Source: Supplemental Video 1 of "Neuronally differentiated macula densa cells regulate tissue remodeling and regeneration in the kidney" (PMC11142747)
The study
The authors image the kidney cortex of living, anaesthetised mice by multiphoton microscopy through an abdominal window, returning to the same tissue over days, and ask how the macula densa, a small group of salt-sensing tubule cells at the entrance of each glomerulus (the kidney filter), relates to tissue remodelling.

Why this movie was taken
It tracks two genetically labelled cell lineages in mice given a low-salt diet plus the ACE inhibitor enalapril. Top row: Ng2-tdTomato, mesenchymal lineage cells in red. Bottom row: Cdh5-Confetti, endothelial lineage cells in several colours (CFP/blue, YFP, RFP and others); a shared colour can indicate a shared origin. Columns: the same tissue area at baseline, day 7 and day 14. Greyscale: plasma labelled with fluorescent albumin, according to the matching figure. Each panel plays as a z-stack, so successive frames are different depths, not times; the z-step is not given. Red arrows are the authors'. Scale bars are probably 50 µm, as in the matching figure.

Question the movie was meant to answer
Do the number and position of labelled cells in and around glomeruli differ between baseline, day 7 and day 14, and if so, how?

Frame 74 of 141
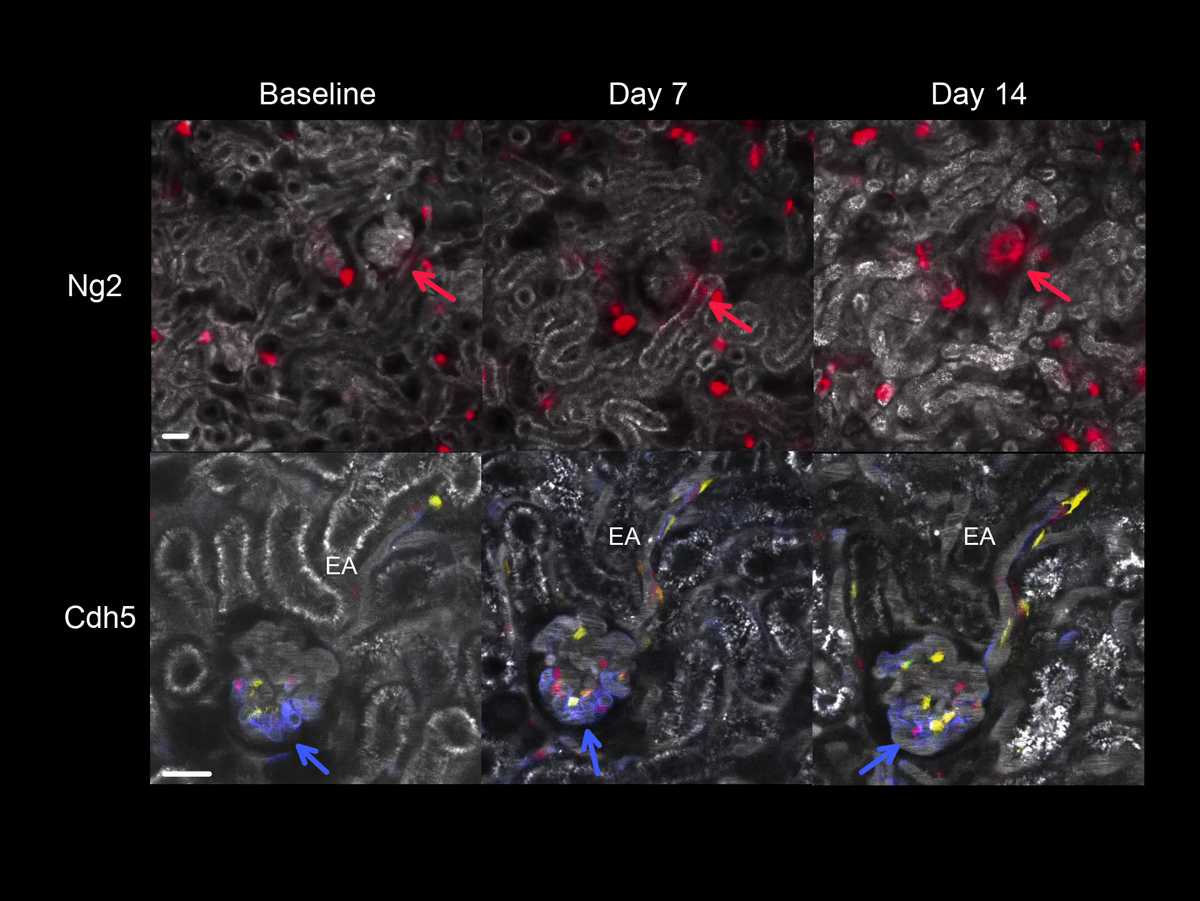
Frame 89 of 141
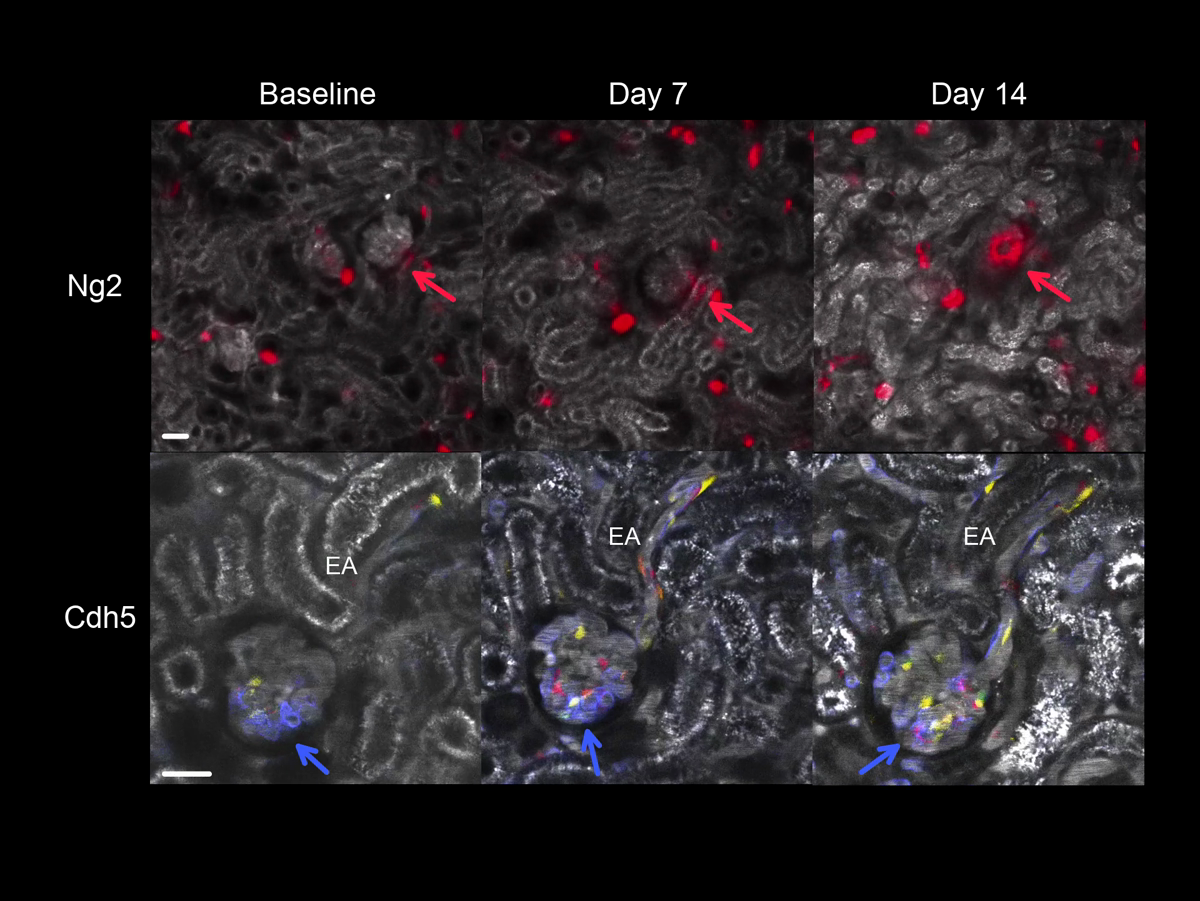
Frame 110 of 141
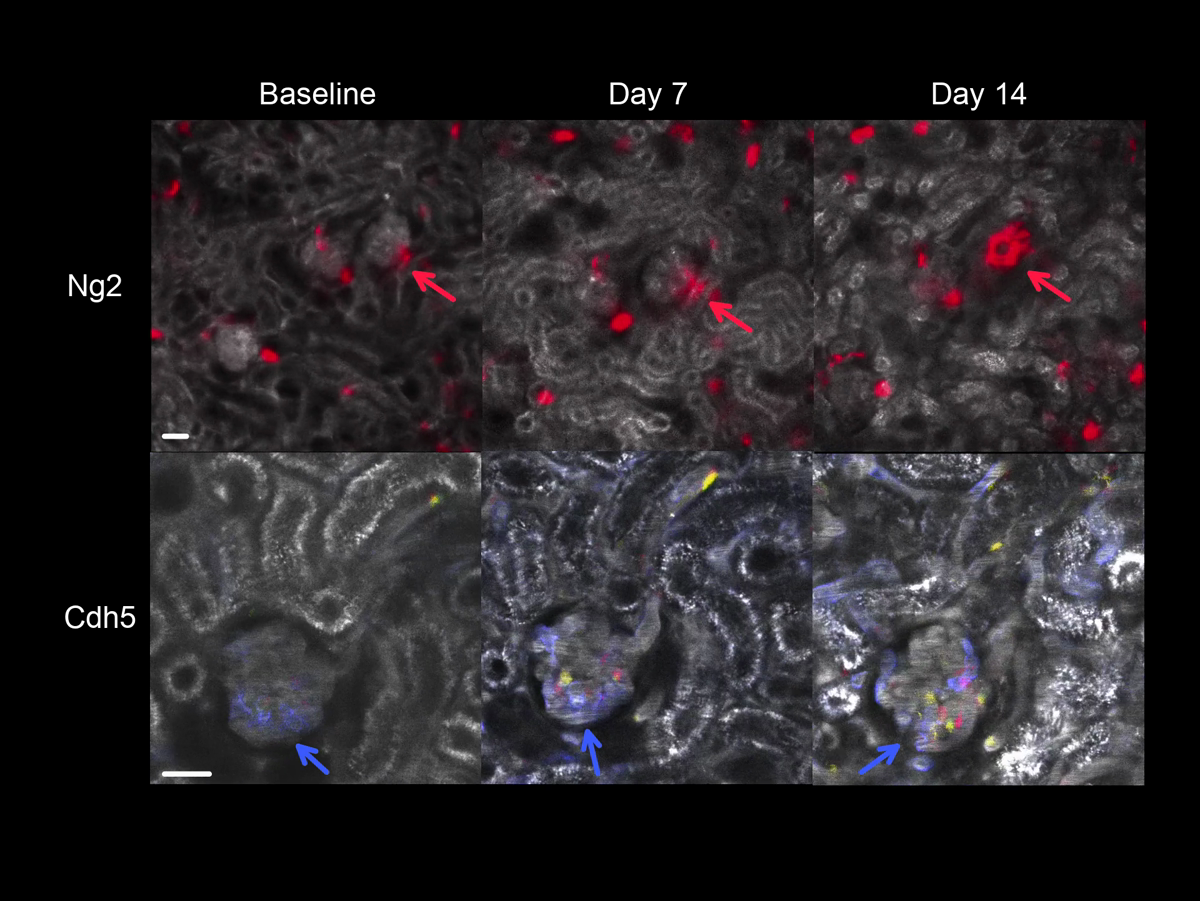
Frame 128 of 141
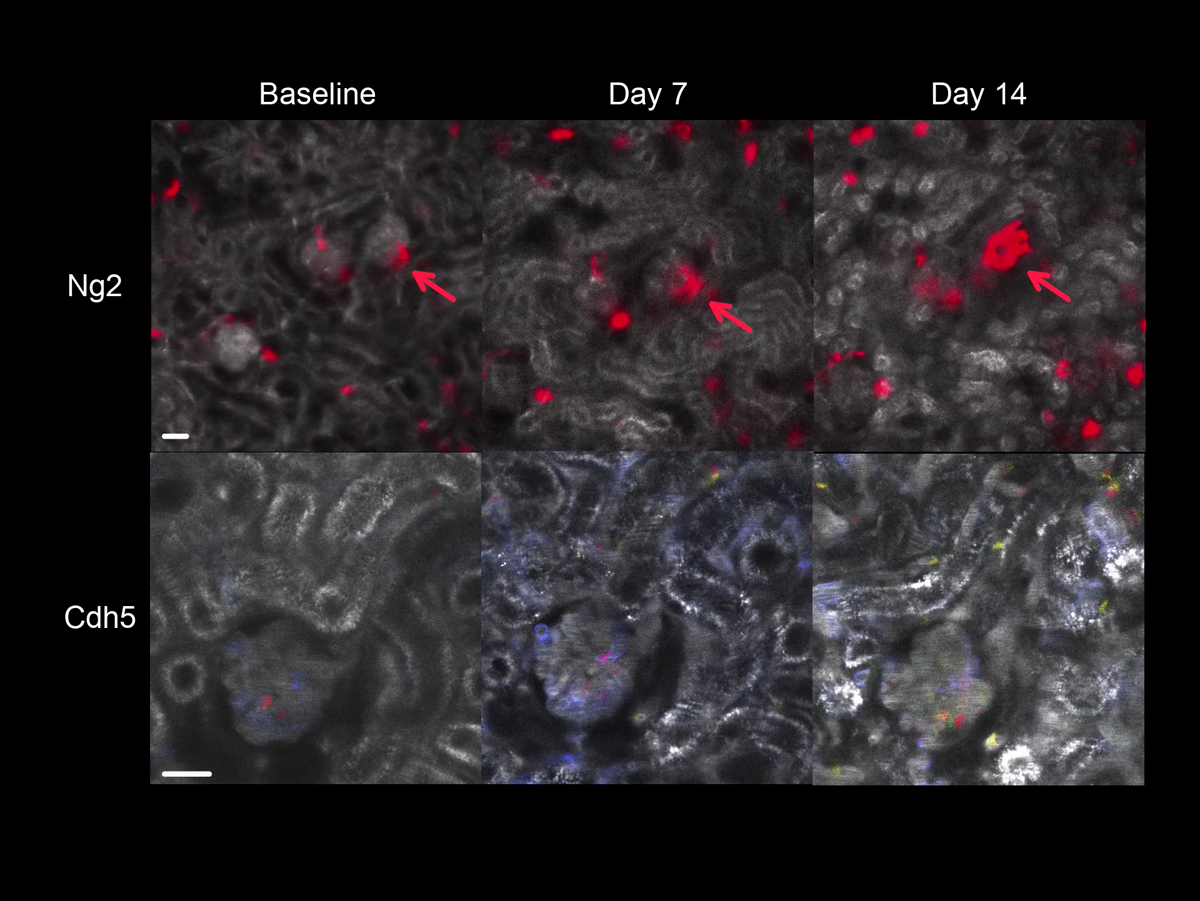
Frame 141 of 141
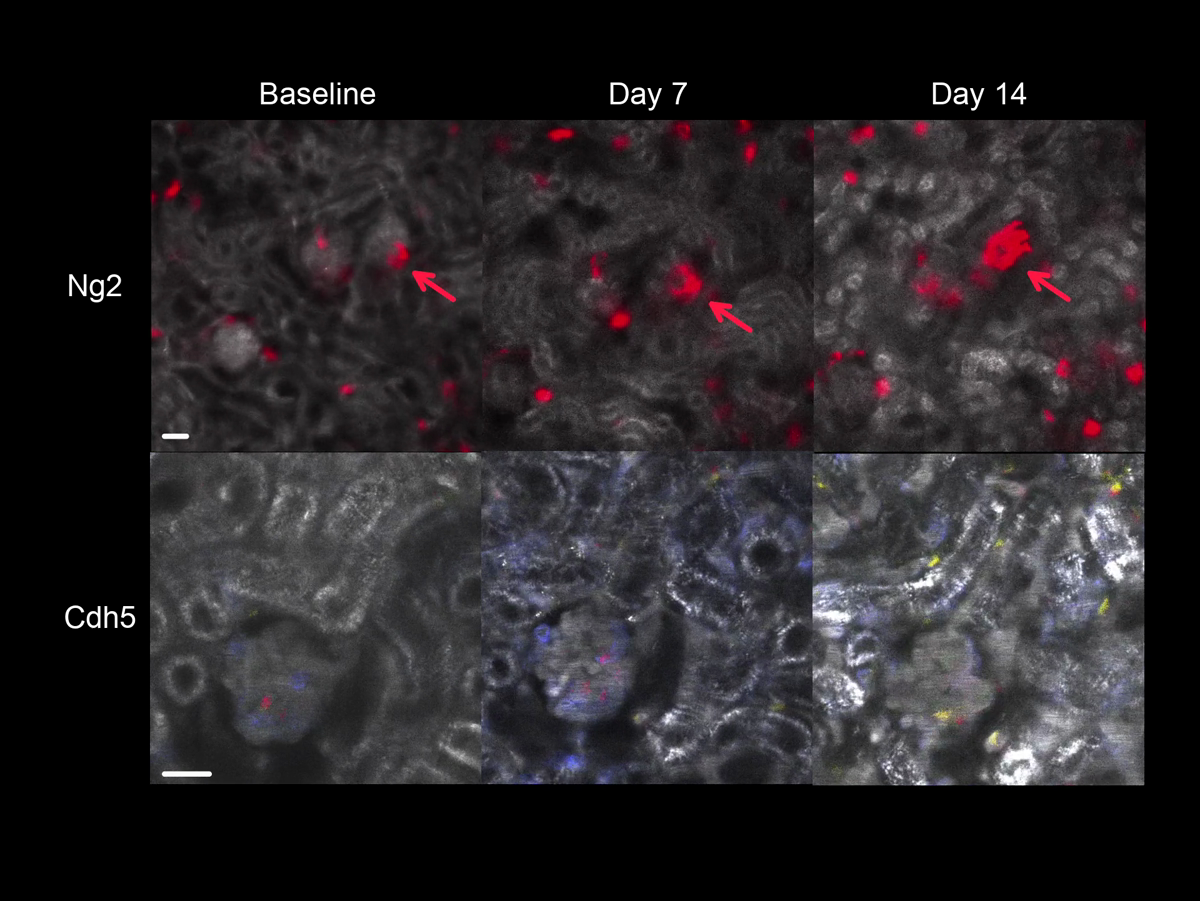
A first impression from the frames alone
Labelled cells form a thick lobed ring around one unlabelled core rather than a diffuse mesangial fill. Seen: on day 14 tdTomato forms a ring with lobed arms that narrows with depth. Day 7 ends as a partial C-shape, and baseline keeps only an edge patch. The core does not stand out as bright plasma. Established: labelled mesangium normally looks like branching stalks between capillaries, and an open arteriole lumen should contain labelled albumin. Inference: the lineage may wrap one structure, such as a capillary lobule, a renin-cell-thickened arteriole with a narrow lumen, or even the macula densa tubule as extraglomerular mesangium. Each would give the expansion a different geometry and target. The day 14 stack is deeper, so the shape comparison is not perfectly matched.

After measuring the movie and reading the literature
Labelled cells ring one core within the filter
In the one mouse kidney filter followed, red-labelled support cells that formed an open C at day 7 of a low-salt diet plus enalapril formed a closed, lobed collar around a single unlabelled core by day 14 at about the same depth, but what the core is cannot be read from the movie.

A glomerulus is a tuft of capillaries held together by mesangial cells, which continue outside the tuft at the vascular pole, where arterioles enter beside the macula densa. The source paper reports that low salt plus enalapril increases Ng2-lineage cells at this pole. Does the day 14 label have a distinct shape?

It does, in one glomerulus of one mouse. What lies in its core could not be tested: its grey signal does not exceed that of equally red pixels outside the ring, so plasma is neither shown nor excluded. There is no staining, no vessel trace and no second movie with this label.

What is seen is a lobed red body around one unlabelled core, present from frame 68 to the end and stable in position over 19 sections. The core is about 20 µm wide, narrowing to about 14 µm, while the red body grows with depth. With brightness scaled to each panel, the day 14 ring is closed in 24 of 24 directions at frames 84-116, against 16-18 at the end of the day 7 stack and 12-17 at baseline. No other red body has a hole (0 of 58 body-sections), although all are smaller than the ring.

The obvious objection is depth. After rotation, the last day 7 sections match day 14 frames 84-100, with correlation 0.43 against 0.13 for a mirrored control. The day 14 ring is therefore already closed at a depth imaged on day 7, where only a C is visible. Local tilt remains possible, and the baseline match is weak.

The best explanation is vascular-pole mesangium seen along its axis, enclosing the terminal afferent vessel or a capillary lobule. The ring lies within the tuft outline at frames 72-76, its arms resemble mesangial extensions, and the authors' sections show Ng2 cells passing from beside the macula densa into the tuft and lobed Foxd1 label in glomeruli. The hole is compatible with mouse afferent size. A renin-thickened arteriole is the main rival: RAS inhibition makes concentric walls, but this body is much larger and has arms.

The paper's Figure 1B shows the same dark-cored body without comment, and one control glomerulus shows no ring. Recruitment at the pole, lineage entry into mesangium and entry vessels embedded in mesangium are known. What is left is one case of a C closing to a ring; its target and cause are untested. The day 14 lower-left glomerulus has no ring. Tracing the core in cleared tissue with CD31, renin and alpha-SMA would decide.

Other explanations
1) Renin-cell-thickened afferent arteriole in cross-section (about 25%). For: RAS inhibition makes concentric walls; renin overlap in Ng2 cells rises here. Against: the body is about 60-120 µm across, whereas six months of captopril gave a 10.6 µm wall; it has arms and seems to lie in the tuft. It may be the deep continuation. 
2) Ordinary capillary loops left dark between dense mesangial stalks (about 15%). For: the control and treated Foxd1 sections show lobed label with gaps. Against: one dominant hole at a stable position. 
3) Macula densa tubule wrapped by extraglomerular mesangium (about 3%). Against: ring lies in the tuft outline and no bright tubule wall is seen at the core. 
4) Display artefact (about 2%). Red plateaus near 195-205 and may thicken the ring and fill gaps, but thresholds scaled to each panel still give a closed ring. 
Depth mismatch as the cause of the C-to-ring change is now unlikely for day 7 to day 14, but a local tilt of the glomerulus or deeper tilt of the kidney is not excluded, and the match has a tolerance of several sections. Baseline to day 7 remains poorly matched.

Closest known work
Nearest: PMC11142747 (source, opened): the same object is pictured and growth at the vascular pole is reported and counted; left as new is only the geometry, a C closing to a ring around one core, in 1 glomerulus. PMC8783690 (opened, passages): RAS inhibition makes renin-lineage cells encircle and thicken arterioles; same concentric form, but over months and in preglomerular vessels. PMC5362207 (opened, passages): serial multiphoton tracking of renin-lineage cells into the tuft and mesangium in FSGS; single cells, no collar. PMC9338909 (opened, passages): review of renin recruitment in intra- and extraglomerular mesangium. PMC6293306 (opened, passages): human afferent chambers and first-order vessels embedded in mesangium, normal anatomy of this geometry. PMC7683536 (opened, passages): mouse glomerular lumen reconstruction, no lineage. PMC11142728 (opened, passages): commentary, no ring in the passage. PMC4279744: not in the open collection, not read.

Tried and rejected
A first depth match without rotation failed (correlations 0.07-0.14). Its positive control worked within a stack (0.48-0.98 and the right shift), so the failure was informative; adding rotation solved day 7 to day 14, but left baseline weak and direct baseline to day 14 unmatched (0.12-0.15). An apparent rise of albumin in the core over the ring was dropped because equally red pixels outside the ring give similar green. A fixed-threshold enclosure test at frame 132 chose points outside the hole, and the brightness-scaled test was used instead. A generic hole artefact is not supported (0 of 58 body-sections), with the size limit noted. Searches returned no title or opening describing an intraglomerular sleeve.

